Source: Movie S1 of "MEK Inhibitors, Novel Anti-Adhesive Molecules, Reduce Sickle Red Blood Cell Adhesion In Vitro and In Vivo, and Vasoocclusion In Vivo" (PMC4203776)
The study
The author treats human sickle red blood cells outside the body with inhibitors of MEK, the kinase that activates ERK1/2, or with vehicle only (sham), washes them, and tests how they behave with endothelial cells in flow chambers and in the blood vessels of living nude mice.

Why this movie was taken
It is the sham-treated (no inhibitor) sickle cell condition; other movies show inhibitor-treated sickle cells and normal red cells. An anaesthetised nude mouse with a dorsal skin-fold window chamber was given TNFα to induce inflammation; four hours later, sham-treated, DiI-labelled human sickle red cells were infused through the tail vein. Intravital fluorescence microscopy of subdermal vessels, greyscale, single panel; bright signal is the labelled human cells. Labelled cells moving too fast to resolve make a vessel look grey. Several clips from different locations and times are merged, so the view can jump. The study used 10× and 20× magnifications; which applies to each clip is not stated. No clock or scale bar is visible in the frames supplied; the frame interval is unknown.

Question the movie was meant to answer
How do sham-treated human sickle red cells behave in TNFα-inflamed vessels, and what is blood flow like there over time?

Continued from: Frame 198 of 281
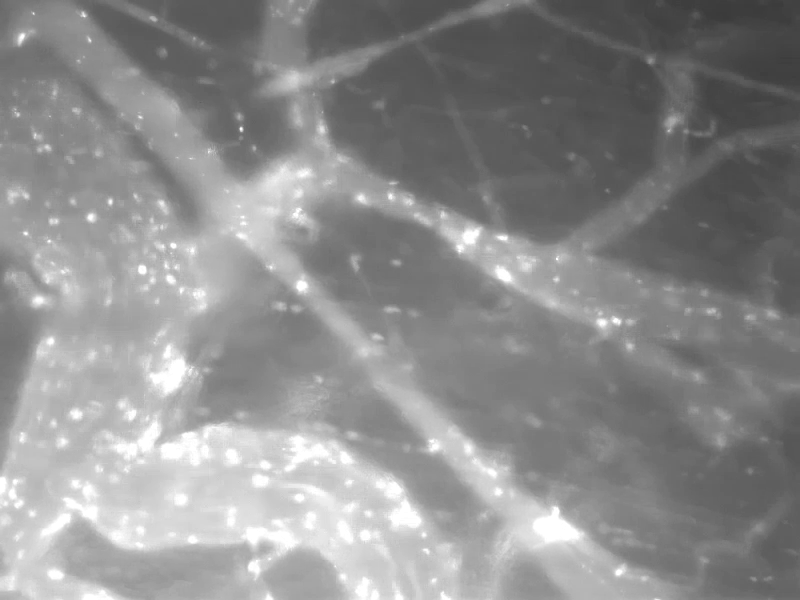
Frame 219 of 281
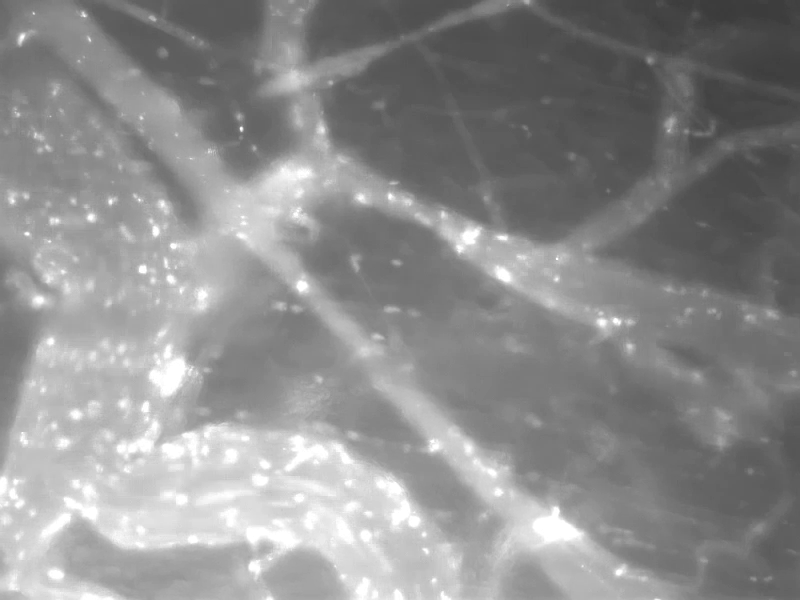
A denser group of sickle cells is now passing beside the clump in the second bed's widest vessel. Over the last frames a loose band of moving cells spans the lumen at and just above the clump's level, with roughly half as many again as at the start of the interval. Farther along, the number rises less. A fresh group probably arrived, although slower flow would also make cells easier to resolve.

Moving cells leave only short smears along this vessel's axis, whereas the curved branch again shows several long, parallel streaks following its bend. If exposure is the same across the field, cells travel faster in the branch, in layered, laminar flow.

Bodies beside and below the clump change repeatedly, and its bright area is now close to its first size, so some passing cells may be retained. On the straight vessel, a small cell that had long held its place slips along the wall until it reaches a larger fixed cell and is no longer separate. It detached and was either recaptured or swept on. Many cells on the branch's outer wall, the medium vessel's two masses and the straight vessel's lower aggregate hold. Adhesion here is durable but not permanent, without visible occlusion.

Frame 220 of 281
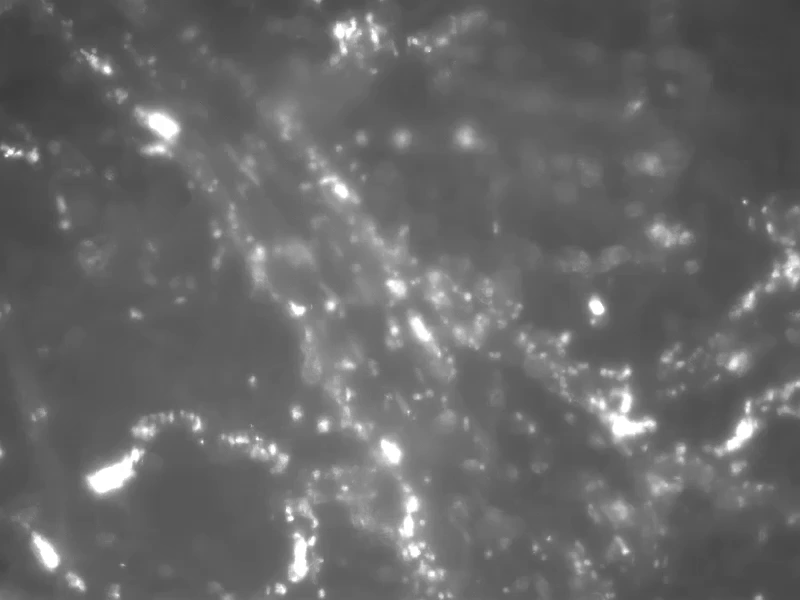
The movie has cut to a third vascular bed, and here sickle cells seem to have jammed some small vessels as well as lining a larger one. The change is one of place, and probably time, so it does not show the earlier vessels closing.

One thin, curved vessel, probably a capillary or small venule, holds cells packed nearly in single file leading to a solid bright mass. This would fit a plug: cells bound to TNFα-activated endothelium, or wedged in the lumen, hold up others behind them, although flow direction is unknown. Other elongated masses lie elsewhere in the field. Two beaded strings run side by side with scattered cells between them, so they may be the cell-lined walls of one wide vessel.

The strong grey column left by fast labelled cells is mostly missing here. Flow may have slowed or stopped in the small vessels, but fewer circulating labelled cells, or different focus or exposure, could also remove the grey. Later frames must show whether these cells stay put.

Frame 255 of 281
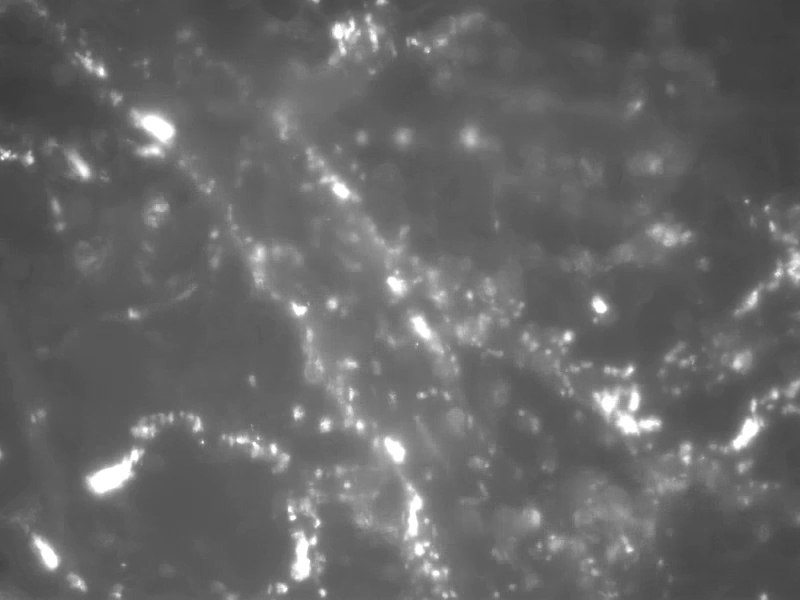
In this third bed, the sickle cells again split into fixed and moving populations, so the small plugs have not stopped flow everywhere. The file in the thin curved vessel and its bright mass keep their places throughout, as do most other large masses, which supports stable lodging and probably local obstruction. Between the two beaded strings, cells and small clumps stream steadily along one wide, cell-lined vessel, probably a venule, toward its upper end.

Farther along, the right-hand string continues as a side vessel joining the venule. Cells creep along it from the aggregate toward the venule, several times slower than those in the venule's lumen, probably rolling. The aggregate extends in this same downstream direction late in the interval, and by the current frame the lobe is parting from it. Its total bright area has barely changed, so flow is probably pulling attached cells off it rather than new cells building it up.

Beyond it, diffuse patches change repeatedly, consistent with cells moving in a deeper vessel. Bodies also appear late in small vessels beside the venule, but whether they lodge is unknown.

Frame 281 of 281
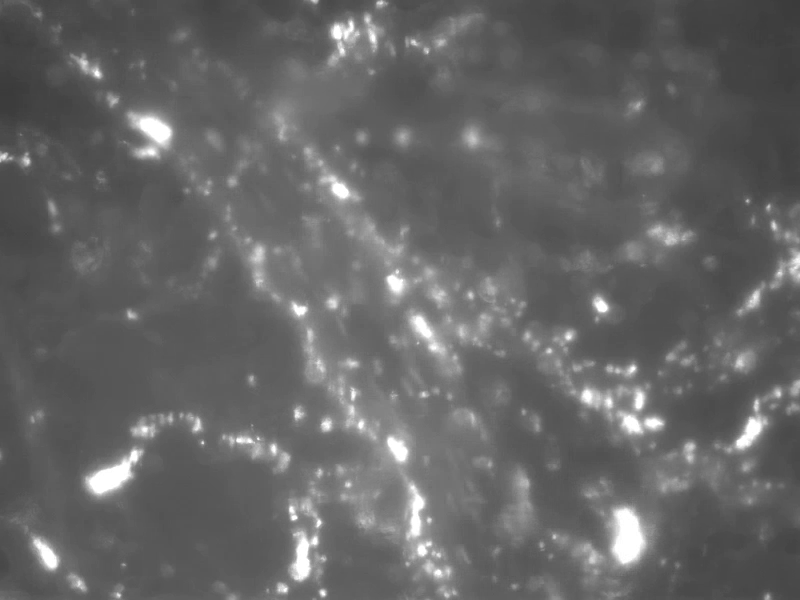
A large, dense aggregate of sickle cells is now moving slowly through the deeper vessel beside the venule. It appears around frame 265 where the diffuse patches had been changing, then creeps away from the venule by about 5 pixels per frame, turning as if following a bend. That is several times slower than cells in the venule, which suggests sluggish flow or drag against the wall. Its bright area grows until about frame 273 and then stays similar, so it may have been assembling, arriving or rising into focus. Fewer cells are resolved around it afterwards, perhaps because they joined it or drained ahead. Whether it lodges is not shown.

The aggregate on the right-hand string keeps breaking up: its parted lobe drifts downstream, thins and spreads, and the bright area falls by about a quarter to a third. Lodged clumps can therefore shed cells back into flow. The late bodies in small vessels beside the venule passed on within a few frames, followed by a short file of cells.

The curved vessel's file and plug, and most other large masses, still hold while streaks cross the venule. The movie thus ends with sham-treated cells durably attached and probably obstructing some small vessels, without stopping flow throughout.

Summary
Inflamed endothelium and sickle red cells can bind each other; in other work, TNFα raises endothelial adhesion molecules, while MEK/ERK signalling promotes ICAM-4-mediated adhesion of sickle cells (PMC3558407) and ICAM-4 binds endothelial αvβ3 (PMC6513067). Molecules are not visible here, and times are frame numbers because the interval is unknown.

In the first bed (frames 1–127, two overlapping views), cells hold along a collecting venule, at junctions and in a packed connecting loop, while others drain through its tributaries. A deeper vessel crosses one tributary and carries groups of cells away from the venule (72–87); a long column later stalls at that crossing (106–127). In the second bed (128–219), flow divides between a wide vessel with slowly creeping cells and a fast curved branch, past fixed wall cells and a junctional clump. In the third (220–281), a file and a solid mass hold in a thin vessel, probably obstructing it, while a venule stays perfused, one aggregate sheds a lobe and another creeps through a deeper vessel.

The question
The movie answers partly. Sham-treated sickle cells clearly attach or lodge: within each of the first three clips (1–35, 36–127, 128–219), more than four-fifths of stationary bright points keep their place. Capture is seen directly when cells arrest beside anchored ones (about frames 25 and 66), and release when a cell slips along the straight vessel (205–219). Many other cells creep slowly, probably rolling. Flow continues in the larger vessels but is uneven. The stalled column (106–127) and the third bed's plug suggest local obstruction, although blockage is not directly proven. No progressive shutdown is visible within a clip. The connecting-branch mass is larger after the cut between 35 and 36, but the elapsed time is unknown and focus could contribute. The companion movies of inhibitor-treated sickle cells and normal cells show about 10–40 stationary points per sampled view, against more than 200 here, but location, magnification and cell dose are not matched, so this supports reduced adhesion without measuring it. This movie alone cannot attribute adhesion to MEK/ERK signalling or TNFα.

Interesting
1. Clumps exchange cells rather than simply grow. The first bed's main cluster enlarges slightly (36–127), the second bed's clump shrinks and recovers (128–219), and an aggregate loses its lobe downstream (246–281). I am confident of the lobe's loss, less of the small size changes, since passing cells add signal. Two-colour sequential infusions with single-cell tracking would measure capture and release.

2. A long column enters the deep vessel quickly, then stalls at a crossing while its rear closes up; no later group passes before the clip ends (106–127). A narrowing, adhesion or packing could stop it. I am confident of the arrest, unsure of the cause and of how long it lasts. Volumetric imaging with a plasma tracer would show whether flow stops and where the vessel leads.

3. A large aggregate creeps through a deeper vessel (265–281), and large bodies also sweep fast through the second bed's curved branch (149–155, 170–173). Clumps shed at one site might obstruct another. Their movement is convincing; their origin and fate are unknown. Photoconvertible labelling of lodged clumps could trace them, with leukocyte and platelet labels to reveal their composition.

